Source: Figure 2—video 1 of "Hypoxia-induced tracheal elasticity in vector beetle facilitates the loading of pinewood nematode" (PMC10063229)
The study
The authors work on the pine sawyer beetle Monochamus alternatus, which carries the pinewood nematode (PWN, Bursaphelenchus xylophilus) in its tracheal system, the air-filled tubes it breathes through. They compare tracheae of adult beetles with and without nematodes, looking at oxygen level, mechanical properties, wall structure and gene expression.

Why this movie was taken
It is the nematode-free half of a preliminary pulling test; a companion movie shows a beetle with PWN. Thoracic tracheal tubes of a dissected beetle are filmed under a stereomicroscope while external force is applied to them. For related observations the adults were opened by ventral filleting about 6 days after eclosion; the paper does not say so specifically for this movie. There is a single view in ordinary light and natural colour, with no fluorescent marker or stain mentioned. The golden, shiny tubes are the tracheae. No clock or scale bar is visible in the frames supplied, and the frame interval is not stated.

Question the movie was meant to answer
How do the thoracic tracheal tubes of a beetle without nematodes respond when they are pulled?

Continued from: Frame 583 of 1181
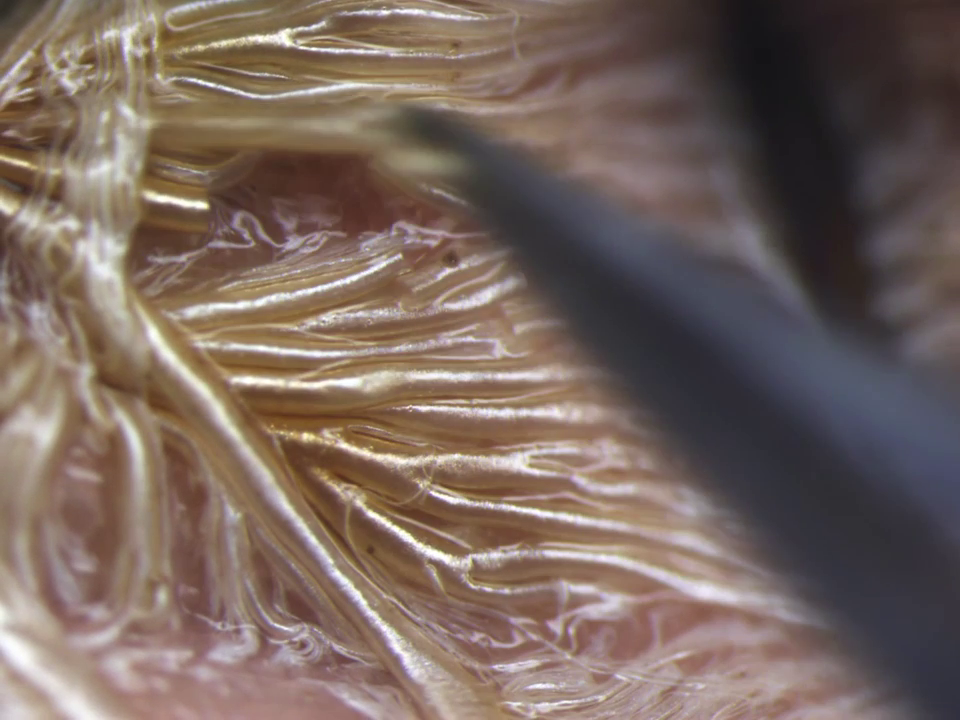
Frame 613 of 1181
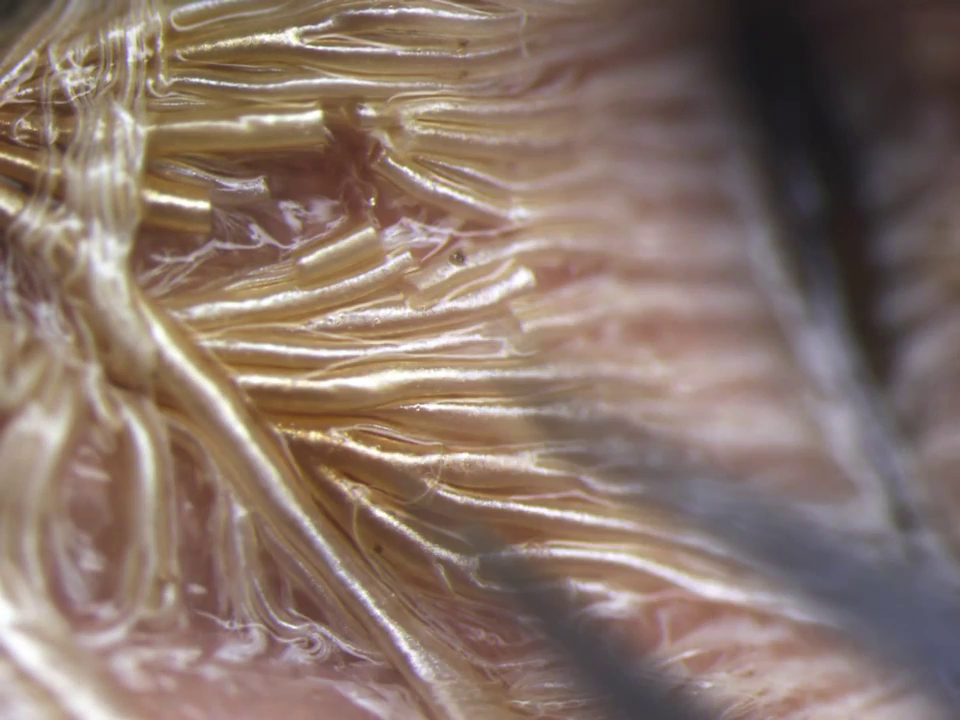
The stump now snaps between trunk and grip, again by clean transverse fracture. The forceps draw it out beyond its straight resting length and it gives way abruptly. The trunk-side part is left rounded and shiny with a square-cut end and no drawn-out tube. Failure therefore probably runs around the thin cuticle between taenidia, while the rings still hold the lumen open, although repeated pinching may have weakened the wall.

After the break the stump's end draws back toward the trunk, and its visible length falls by about 15%. Nearly all of this lies between the trunk and the crosswise step, while the part from step to cut end keeps its length. The recoil is therefore local to the trunk end, by hidden tube sliding back or by elastic wall there, and is not spread along the branch. The step was there before any pull, so it is no partial crack.

A short, straight tube fragment then appears on the lower branches, probably the lost piece dropped by the tips. Its length matches what the stump has lost, so no permanent stretch is evident. A pale flap also springs up beside the older stub, perhaps a recoiled neighbour. The open forceps now hover over the lower branches, which remain continuous where visible.

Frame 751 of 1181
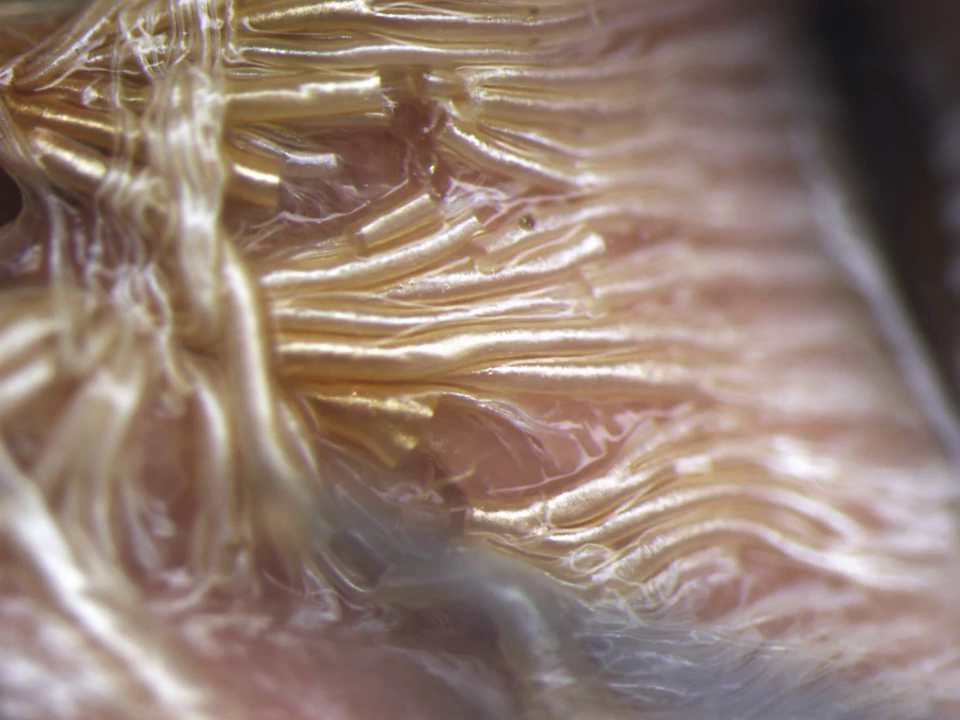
The load now reaches the thick lower continuation of the trunk, which carries far more displacement than the side branches before it also breaks transversely. The forceps close on this tube, lift it and draw it outward until it is a pale, taut strand. The junction, which had barely moved before, is dragged along, and underlying pink tissue tents up, so attachments to surrounding tissue share the force. The span to the grip grows by about a third, but junction rotation, slippage and hidden length contribute.

After release, the trunk lies as a curved, shiny stump with a square-cut end, and a bent outer piece remains beside the tool. The tube wall itself is not drawn out, but fine pale strands trail from the cut end across the bare tissue. They may be soft sheath or connective tissue that outlasted the cuticle, or fine tracheae lying beneath. The stump is shorter than the loaded span, which could reflect recoil or a break inward of the grip.

Several lower branches have failed too: short inner stubs face displaced outer tubes across bare tissue. Those outer tubes arch smoothly without flattening, probably because they have lost inner tension and are crowded outward. The tool then sweeps the trunk stump down toward the lower tissue, beside the bent outer piece.

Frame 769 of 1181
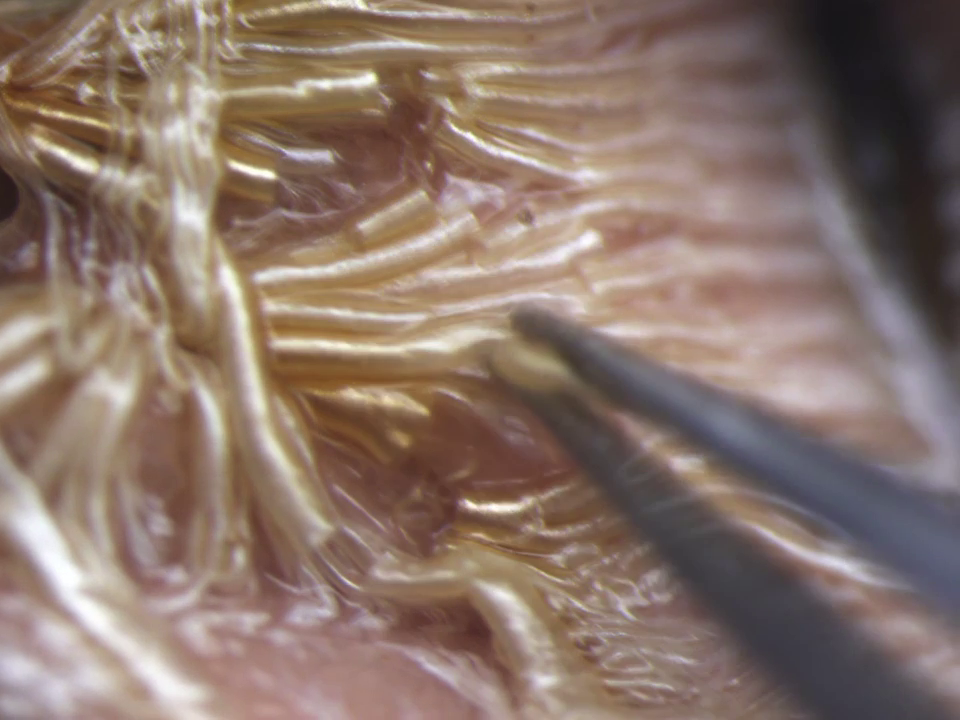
The broken trunk now shows that its layers failed differently. Fine pale strands span the short gap between the square-cut stump and the bent outer piece, while the stiff tube wall is cleanly parted. They are probably soft outer sheath, epithelium or connective tissue, although fine tracheae lying underneath could look similar. The stump stays where the tool swept it after the tool has gone, so little elastic tension is left to return it to its former course.

The next test falls on the thick middle branch, still continuous from the trunk to the tips. The forceps straddle it and start to lift it into a gentle bend. The broad, pale piece between the tips arrived with them and is probably still a carried fragment, so it tells nothing about this branch's wall. The inner span stays round, shiny and hardly longer, and the neighbouring stumps barely shift. The branch is therefore being bent and positioned rather than clearly stretched, and no new break is evident.

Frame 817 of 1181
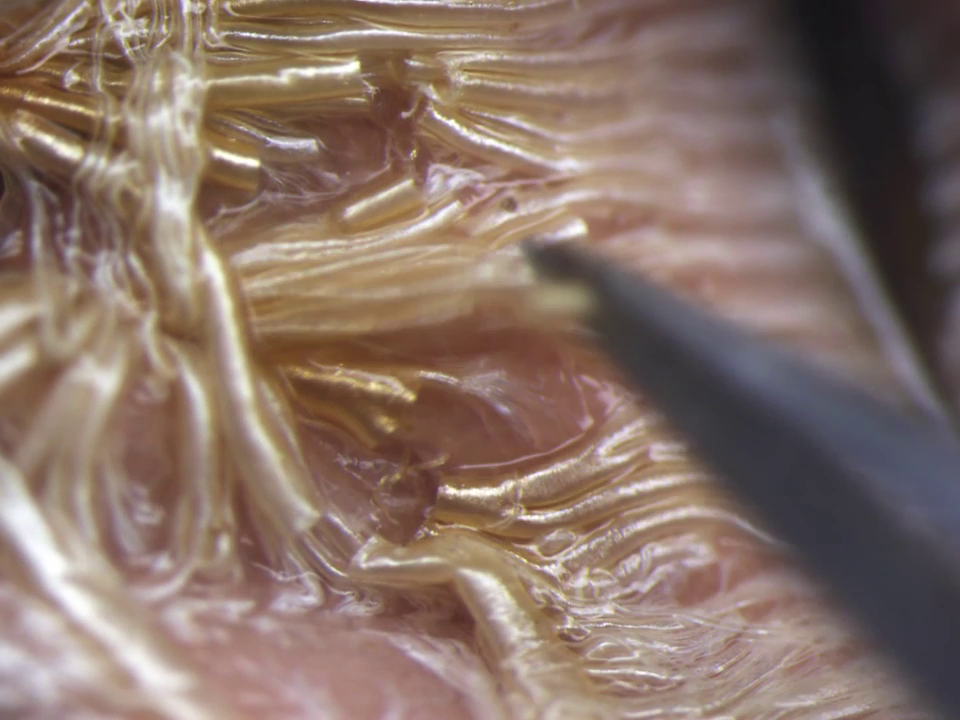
The middle branch is loaded in two attempts, and by the end its neighbours appear to share the pull. The forceps close and lift it, reopen, regrip closer to the trunk and finally draw outward. The pale, blunt piece at the tips is the one they have been carrying, so it does not show that this branch has lost its outer connection; the tube beyond the grip is hidden by the tool.

During the last pull, this branch and several alongside it become a straight, pale sheet of parallel strands converging on the grip. Nearby tubes may be caught directly or drawn along by connective tissue. The trunk-to-grip span grows by less than a fifth, and straightening or slippage could explain that without much wall stretch. The lost sheen may mean flattening, but lifting out of focus looks similar.

No new break is visible. The trunk and stumps shifted together when the branch was first gripped, with the whole field, so the preparation moved then; during the final draw the trunk stump hardly moves, and the junction does not yield.

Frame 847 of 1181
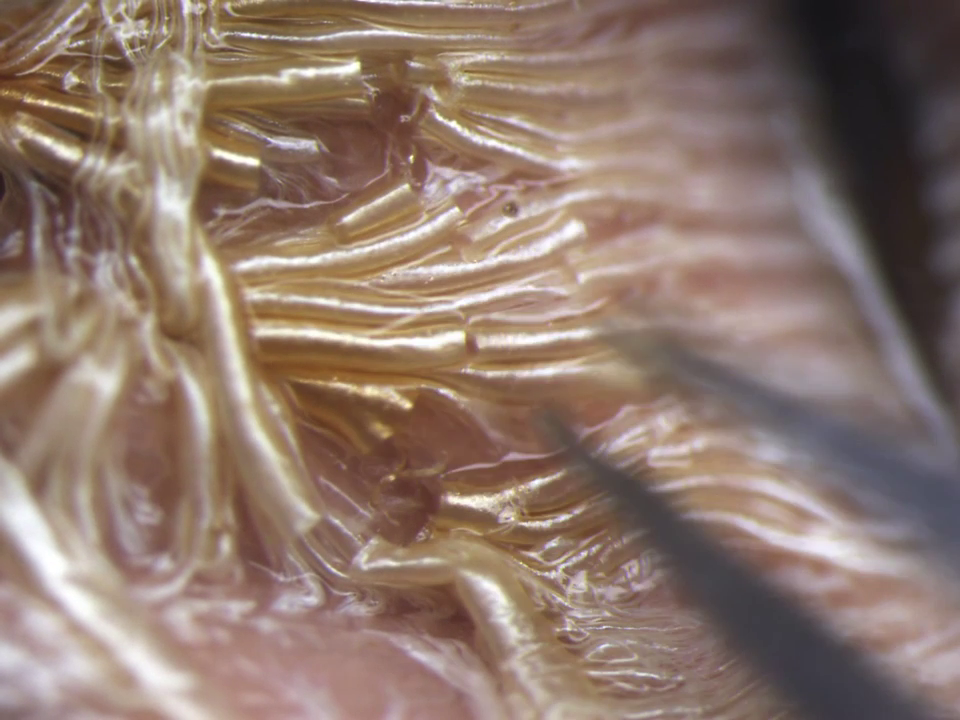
The middle branch gives way after a short hold in which nothing visibly lengthens, so the wall fails abruptly rather than creeping. It breaks across, between trunk and grip, leaving a rounded, shiny stump with a square-cut end. Once the forceps open, the outer part lies in line with the stump across a narrow, thread-free gap. It runs outward under the tool, so it is probably still anchored to the muscle and has sprung back, and not a loose piece dropped there. The two cut ends almost meet without overlapping, which suggests little permanent stretch.

The neighbouring branches spread from the pale sheet back into separate, gently wavy, glossy tubes. Their earlier dullness was therefore probably defocus or reversible squeezing, not lasting collapse or air loss. Most were probably drawn along without taking damaging load, though some blunt ends remain among them. The trunk stump moves back by only a small amount on release, so its junction stayed anchored. The returning forceps straddle the outer part without a clear new pull.

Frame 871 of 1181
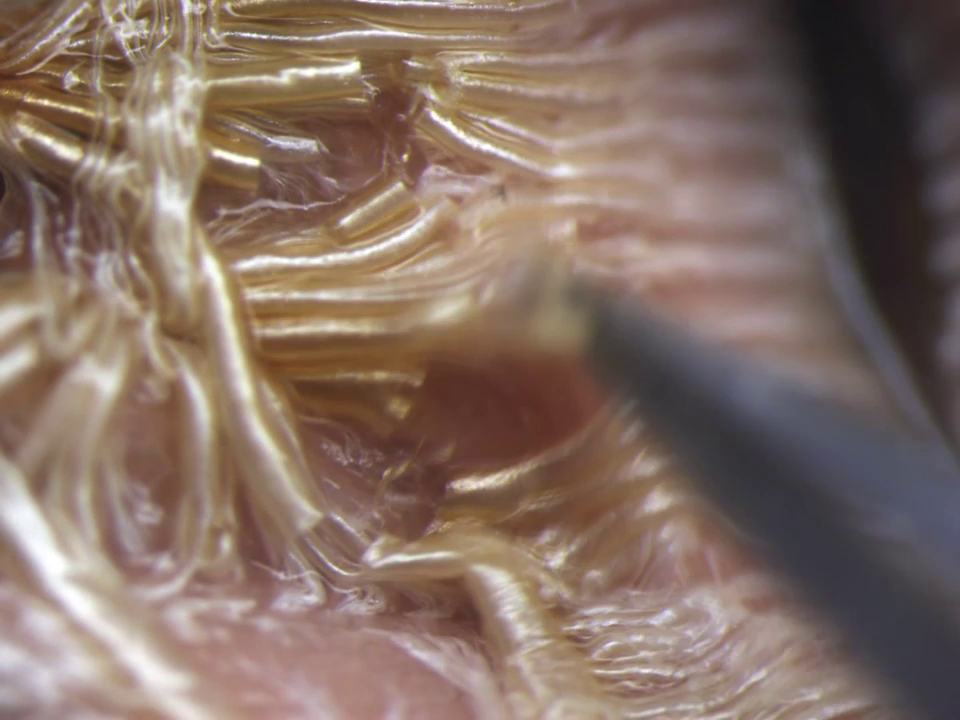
The adjacent lower branch, still continuous with the trunk, is now being gathered up with the severed outer part of the middle branch, so this is a new loading rather than another failure. One tip first presses on that outer part while the cut across the middle branch is still visible. The forceps then close quickly and lift, the tubes crowd sideways into a pale, blurred bundle, and the stump's squared end tilts with them. The broken stump cannot pass tension to the outer part, so any pull reaching the trunk must run through intact neighbours, or through soft strands too fine to see here.

Dark red tissue, probably muscle, opens beneath the lifted bundle, suggesting that the tubes separate from it fairly easily. The trunk and older stumps barely move, so little load seems to reach the junction yet. A blunt piece at the tips is the fragment they have been carrying and gives no sign of whether the outer connections hold. The cut is now hidden by overlap and defocus, and neither wall stretch nor a new break can be judged.

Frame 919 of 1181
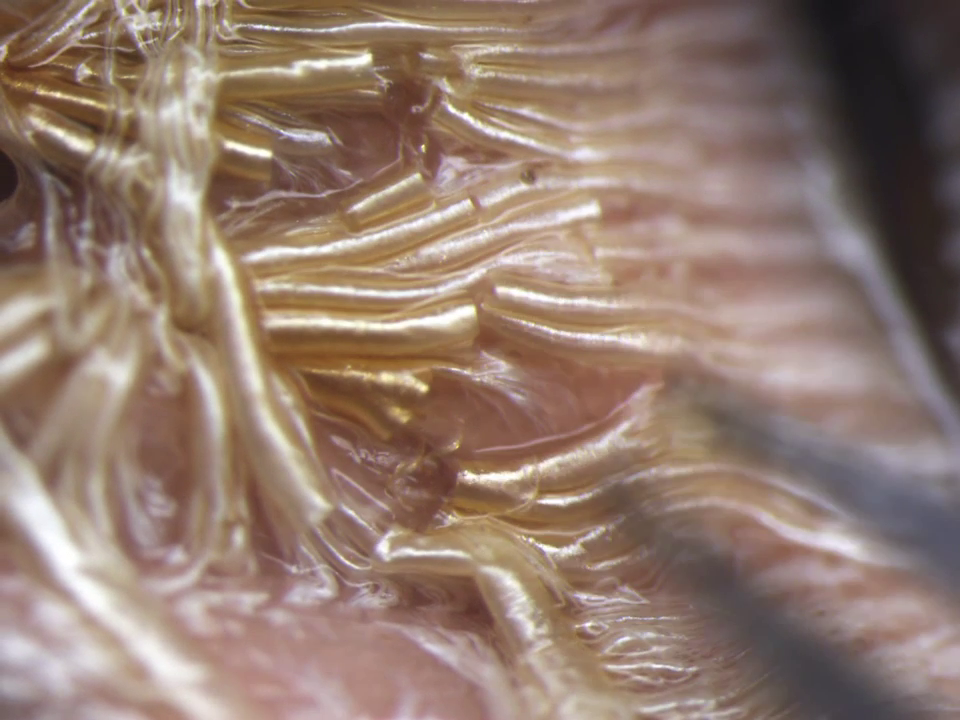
The adjacent lower branch has now snapped across, confirming that it carried tension to the trunk. The forceps draw the bundle outward, then open and regrip closer to the trunk, so the visible span shortens by changing the grip; any elastic recoil is hidden in that. The branch is then lifted taut at an angle and gives way abruptly as the tips move outward, leaving a thick, shiny end beside the middle stump, cut almost level with it.

As the tips release, two outer tubes spring back over the muscle and come to lie just beyond the cut ends, probably the outer parts of the middle and lower branches, still anchored outward. The narrow gap left between them and the stumps suggests little permanent stretch. Another clean break fits circumferential failure between taenidia, although repeated pinching may have weakened the cuticle.

The gathered neighbours settle back as separate, rounded tubes, some already ending bluntly, so bundling did not collapse them. Fine strands over the pink tissue may be torn soft attachments. The open forceps, with a pale fragment still clinging to one tip, now reach the lower outer tubes, which still arch smoothly.

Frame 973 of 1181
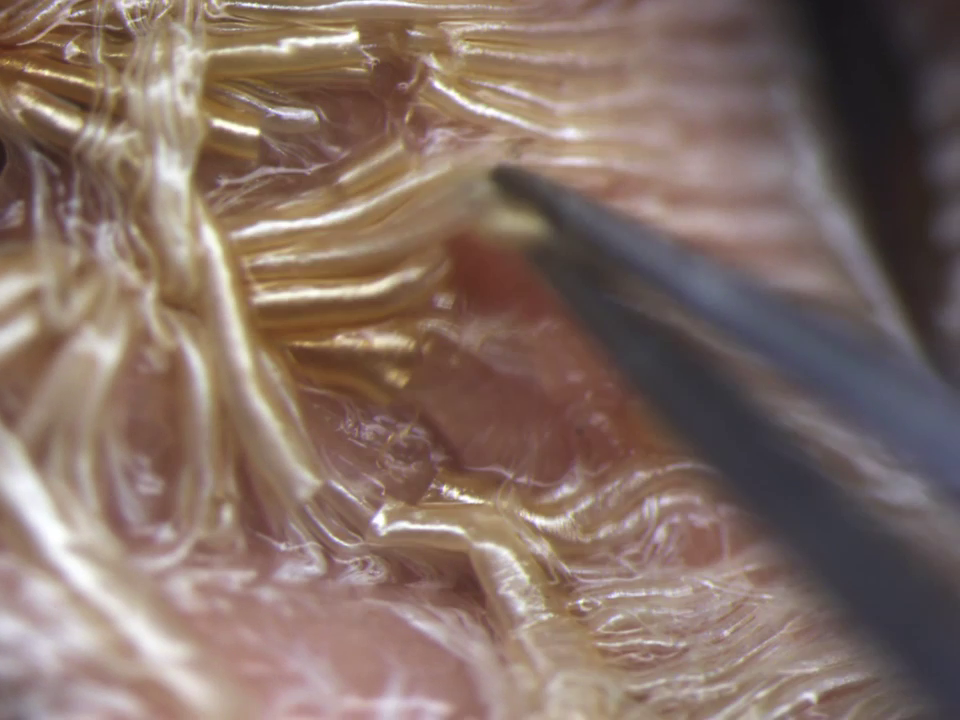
The severed outer part of a lower branch now shows how tightly the tubes are held by the tissue they supply. The forceps pinch its free inner end, lift it and draw it outward. With no link to the trunk, it peels back from the dark red tissue, probably muscle, and folds toward its outer attachments instead of becoming taut. It is released as a crumpled, dull end, still apparently joined to the outer tubes. The wall therefore probably has a limit to reversible bending, beyond which the taenidia no longer hold the lumen round, though direct pinching could do the same. The trunk and stumps barely respond, and the neighbouring outer tube remains smoothly arched.

The forceps then regrip the middle branches, which converge as a pale bundle on the tips. The thick stump below bends upward without collapsing. Their span is not longer than before and the preparation shifts inward, so this is gathering rather than clear stretch. No new break is visible.

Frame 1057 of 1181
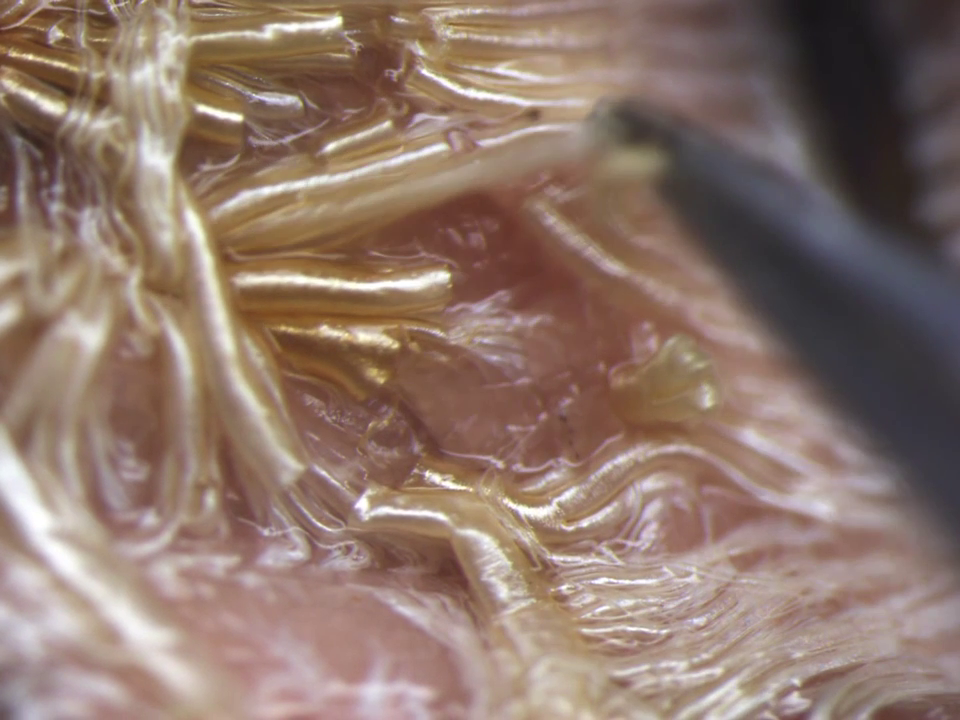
A middle branch is now in tension between trunk and grip and has not visibly snapped. The forceps first ease and regrip, then swing it sideways. It bows into a smooth curve, as a ring-braced tube would, with no lasting change in length. The final outward draw is fast: the branch becomes a straight, pale strand and its visible span grows by roughly a third. Slack, slippage and tubes sliding along one another could supply much of that, so it is not a wall strain. The preparation shifts slightly inward as a whole, so the trunk junction still seems anchored. A crosswise gap in the tube alongside could be a new fracture, but is more likely the earlier cut.

The thick lower stump, bent upward before, is straight and shiny again, so its bending was reversible. The pinched outer end stays crumpled, supporting lasting damage to its taenidia. Fine strands splay near a broken stump, probably torn sheath or connective tissue that outlasted the cuticle.

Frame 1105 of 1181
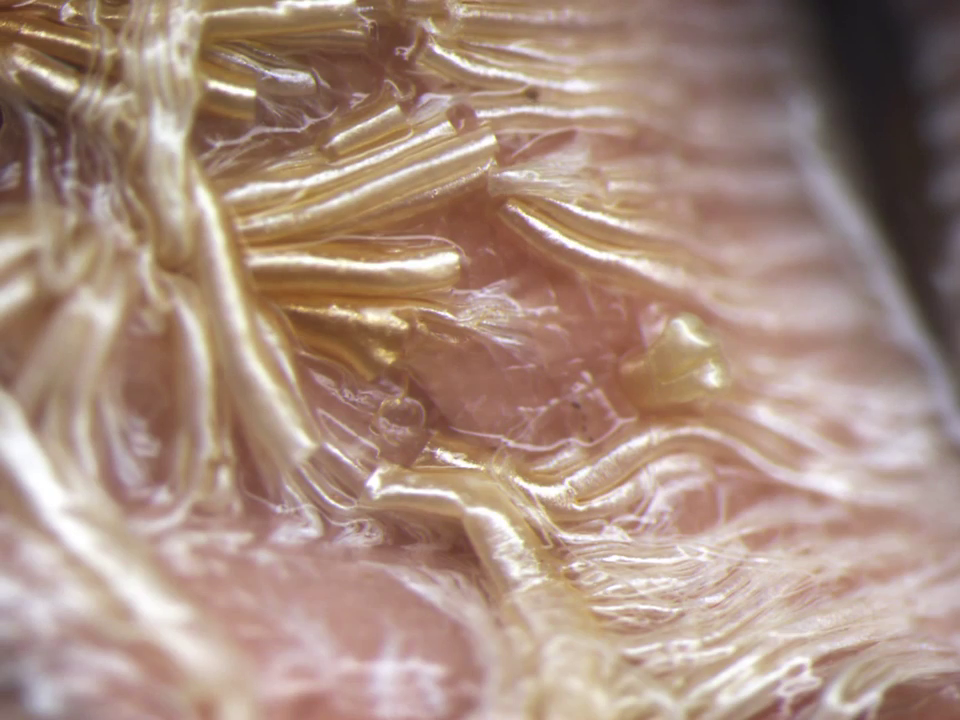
The middle branch has now snapped across, after a brief easing of the load. The tips first move inward and the visible span shortens by about a fifth while the branch stays fairly straight. This hints at elastic recoil, though slippage or tubes sliding together remain possible. A fresh outward draw then ends in an abrupt break inside the grip. The trunk-side part is left as a shiny stump with a square-cut end, about two-thirds the length of the last taut span. A curved outer piece hangs from the tips and accounts for much of the rest, so little permanent stretch is evident.

A round opening at the end of the neighbouring tube supports the earlier cut I favoured there, and suggests its taenidia still hold the lumen open. When the forceps let go, a pale, streaked, flattened band with a squared inner end comes to lie just beyond the new stump. It is probably the released outer piece, crushed by the tips, perhaps with torn sheath on it; its lumen no longer looks round. After the tool withdraws, the whole preparation shifts together, so that is handling. The stumps stay rounded, the pinched outer end stays crumpled, and the junction remains anchored.

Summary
The thoracic tracheae are air-filled trees whose cuticle is braced, in insects generally, by chitin-rich taenidia that hold the lumen open while the tube bends. At frame 1 the trunk and its parallel branches are continuous, gently wavy and shiny. Forceps then load the branches one after another. Early pulls (by 277 and 367) leave blunt stumps opposite separated outer pieces. A thick branch snaps across by 385 and its stump breaks again by 427. A neighbour survives repeated strokes from 475, snaps at about 535, and its stump breaks again by 613. By 751 the trunk's thick lower continuation has broken after dragging its junction and tenting the tissue. Middle and lower branches follow by 847, 919 and 1105. Most stumps stay rounded, shiny and square-cut, and bent or crowded tubes usually recover. One pinched outer end stays crumpled from 973. Damage accumulates branch by branch, while the remaining attachments near the trunk mostly hold.

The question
The movie answers this partly. Without nematodes, pulled tracheae straighten, become taut, then usually break abruptly and transversely, with little visible permanent stretch and no long drawn-out tube. The clearest evidence is at frames 385, 427, 547, 613, 847, 919 and 1105. Spans lengthened greatly under load (475–553, 1057) and shortened on easing or after a break (523, 613, 1105). In the best-tracked branch, natural marks show that much of this change lies beside the trunk, where hidden tube probably slides out and back, while the length of wall farther out is the same after breaking as before pulling. Elastic stretch during a pull is still possible. Force, true strain and stiffness cannot be read, and pinching may have started some breaks. This is one preparation pulled by hand, so it cannot show whether nematodes change the response; that needs the companion movie and calibrated tests.

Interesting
1. Breaks are repeatedly square-cut (385, 547, 613, 847, 1105). Cracks may run around the thin cuticle between taenidia. I am confident of the shape, only moderately of the cause. Electron microscopy of broken ends, and pulling with glued rather than pinched ends, would test it.

2. Fine pale strands span or fringe some breaks (727–769, 1057). Soft sheath, epithelium or connective tissue may outlast the cuticle and keep tubes linked after the airway fails. The strands are clear, but their identity is uncertain, since fine tracheae look similar. Membrane, nuclear and collagen stains, with pulls before and after enzymatic removal of soft layers, would help.

3. Bent tubes usually regain their shape (427, 1057), yet a pinched outer end stays crumpled (973–1105) and another gripped piece lies flattened at 1105. Taenidia may buckle irreversibly beyond a limit. I am moderately sure of lasting deformation, less of its cause. Controlled bending and crushing, separately, with imaging of lumen and taenidia, would find the limit.

